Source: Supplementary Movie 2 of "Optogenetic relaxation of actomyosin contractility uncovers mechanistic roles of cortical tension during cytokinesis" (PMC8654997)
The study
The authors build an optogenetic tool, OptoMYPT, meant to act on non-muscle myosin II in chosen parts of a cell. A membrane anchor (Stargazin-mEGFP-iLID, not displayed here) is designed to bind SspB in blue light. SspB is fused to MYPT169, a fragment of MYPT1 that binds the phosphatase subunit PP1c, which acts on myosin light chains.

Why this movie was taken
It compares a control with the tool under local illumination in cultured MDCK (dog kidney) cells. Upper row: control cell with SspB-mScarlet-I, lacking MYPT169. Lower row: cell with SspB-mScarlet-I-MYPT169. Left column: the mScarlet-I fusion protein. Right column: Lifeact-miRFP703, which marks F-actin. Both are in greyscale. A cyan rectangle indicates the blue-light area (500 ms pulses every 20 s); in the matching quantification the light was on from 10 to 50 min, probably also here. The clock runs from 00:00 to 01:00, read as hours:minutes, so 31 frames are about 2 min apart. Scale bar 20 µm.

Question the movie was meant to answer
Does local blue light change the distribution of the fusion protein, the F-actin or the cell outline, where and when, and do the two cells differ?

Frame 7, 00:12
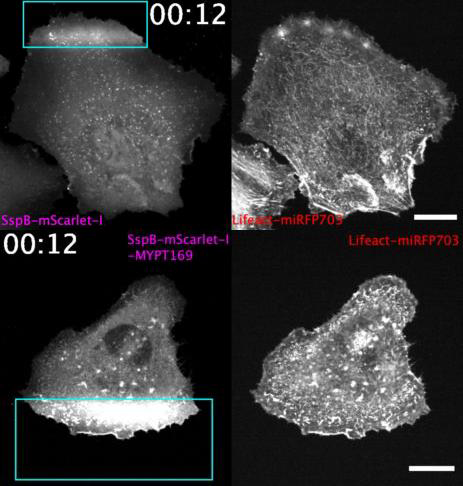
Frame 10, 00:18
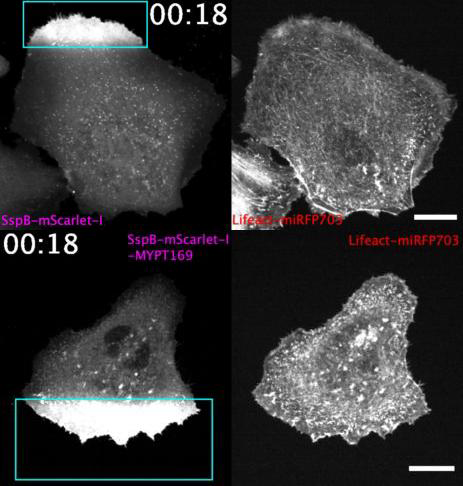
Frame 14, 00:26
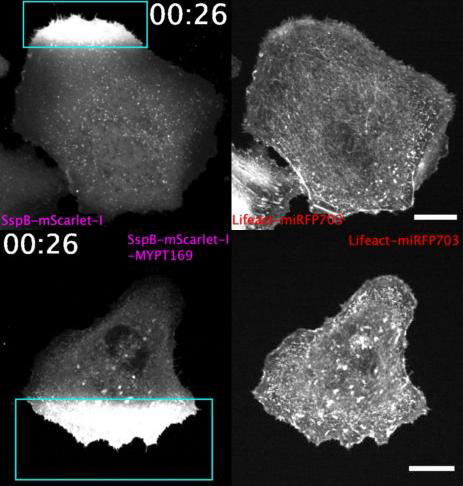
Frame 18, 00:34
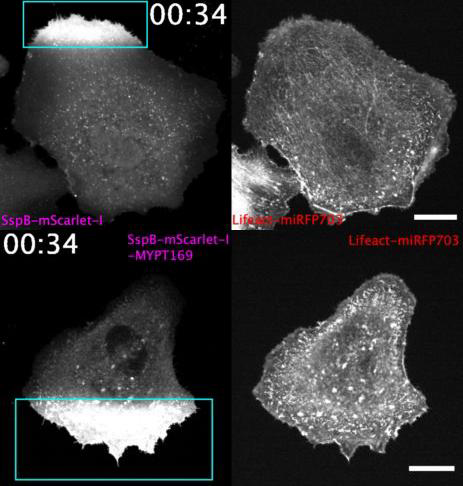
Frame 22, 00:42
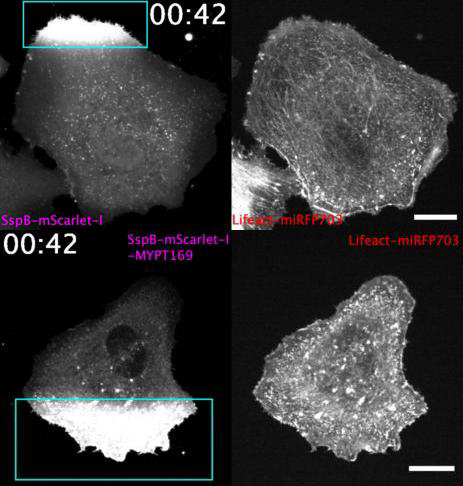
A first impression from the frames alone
Recruitment is complete in about 2 min, but net spreading speeds up only more than 10 min later and only in part of the lit front. Seen: the MYPT169 fusion fills the lit sector by 00:12. The edge then makes pointed projections and pauses around 00:20-00:22. It advances most from about 00:24 to 00:42 as separate tongues near the middle of the front. The lateral shoulders, although also filled with fusion, gain little, and the sector changes from a shallow bow to a narrower tongue. Established: iLID capture takes seconds, and removing phosphate from myosin light chain usually does not take ten minutes. Inference: a slower step may set the timing, such as disassembly of myosin filaments, adhesion turnover or assembly of branched actin. The shoulders may be held by actin arcs or adhesions that outlast myosin inhibition. The signal saturates, so unequal recruitment along the front could be hidden. The average speed equals the creep before light, so part of the lag may be ordinary rhythm.

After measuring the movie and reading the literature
Slow, uneven cell spreading after light-driven myosin relaxation
In this one cell the lit edge spreads unevenly and fastest more than ten minutes after the light comes on, but the tool itself is still loading for several minutes, the edge was already advancing, and none of three other cells with usable edge data shows such a delay.

OptoMYPT brings a phosphatase to the membrane in blue light to switch off myosin. The first reader saw the tool fill the lit margin by 12 min while the edge sped up only >10 min later and only in its middle, and proposed a slow step downstream. Said first: no movie marks myosin or adhesions, so the cause cannot be tested, and the lag itself came out in 0 of 3 other MYPT169 cells.

The geometry is right in this cell. The middle advanced about 9-13 um at two main tongues, the left shoulder 2-3.5 um, the right about 0-1. A small retraction occurs at 20-22 min. The one control shrinks in the lit area.

The timing claim is weak. Saturation hid loading: rim fusion rises 33, 134, 165, 176, 179 from 10 to 18 min, and unlit cytoplasm reaches 57% of its final depletion at 12 min. Movie 6, unsaturated, loads equally slowly. The paper plots the same tail for MYPT169 and PP1c, and its blots show phospho-MLC unchanged at 1 min and lower from 5 min. The mid front already crept at 9.1 um2/min before light, 9.8 at 10-20 and 14.0 at 22-42; the break lies anywhere in 16-28 min, and the rate is not significantly above pre-light (p=0.31). Tongues leave their pre-light range at 16-18 min.

Elsewhere, Movie 5 responds within about 2 min and Movie 3 within about 1-4 min. Movie 6 gains most in its first minutes of light but was already rising. Tongues appear in all three.

This cell is most likely the top trace of Fig 2g (dip 20-22, knee 32-34 min), and its kymograph is Fig 2f. The paper adds that margins by stress fibres do not respond. So the raw course is in print, though no lag is named.

Against my reading: rim loading is flat from 16-18 min while speed peaks at 24-30, bulk phospho-MLC is mostly down by 5 min, and the right shoulder fills without moving. Early rim fusion correlates with later advance in the mid front (r 0.69-0.77), but this fades by 16 min and is absent to weak after light off.

I conclude that a fixed >10 min lag is unlikely (about 85% against). A graded response on top of existing spreading is the best account (~65%); loading as its main timer is inference (~40%). A permissive local state remains possible, n=1.

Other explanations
(1) Ordinary protrusion rhythm explains the late speed-up: for, p=0.31 v pre-light rate; 1 of 15 Control-light traces also rises late to ~380 um2; Movie 6 rises before its light; against, the paired control declines, and the break fit gives a slope gain above zero. ~20%.
(2) Slow step after complete recruitment (filament, adhesion or Arp2/3 turnover) of >10 min: for, rim fusion flat from 16-18 min while speed peaks at 24-30; bulk phospho-MLC mostly down by 5 min; against, 0 of 3 other cells, and recruitment incomplete at 2 min. ~8% as a fixed step; a shorter downstream step of several minutes is not excluded.
(3) Unequal recruitment chooses the tongues: for, rim fusion at 12 and 14 min v later advance in mid front r=0.69 and 0.77 (0.48 at 16); left shoulder 88-150 v up to 215; depth of lit lamella r=0.72; against, right shoulder reaches 199-250 and does not move; after-light images, with no saturation, give r about 0 to 0.35. Thickness and overlapping bins confound. Partial contributor ~35%.
(4) Arcs or adhesions hold the shoulders: the paper's stress-fibre result makes it plausible, nothing here marks them. Untested.
(5) Drift or segmentation: panels register to one pixel, thresholds agree; ~2%.

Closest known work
PMC8654997 (source, opened): same cell, kymograph and area curve; PP1c loading and phospho-MLC time courses; responding margins limited to lamellipodia. It does not name a lag. Left as new: only the per-position onset map and the filled but static right shoulder, both n=1. PMC3396643 (opened): REF52, blebbistatin washout; arcs return after ~3-5 min, lamellipodial activity settles by ~15 min. Same: minutes-scale coupling of myosin and protrusion; differs: global drug, reverse direction. PMC2797395 (not opened, abstract): myosin IIA and IIB oppose each other in lamellipodia extension. PMC6635457 (not opened, abstract): ERK/RSK acts on myosin phosphatase and edge dynamics. Five searches found no optogenetic study of lag to protrusion; the search covers open papers only.

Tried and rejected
Complete recruitment by 12 min: rejected. Sharp onset >10 min: range 16-28 min, i.e. 6-18 min after light. Lag in Movies 3, 5, 6: not found, while the same area measure sees their protrusion. Pre-light advance as predictor: r=0.19. Pre-light Lifeact as predictor: no value returned, not used. Movie 5 break in the shorter window (10.5 min, 95% 9.5-11.5) falls before the rectangle is shown, so its lag is known only to within a couple of minutes.

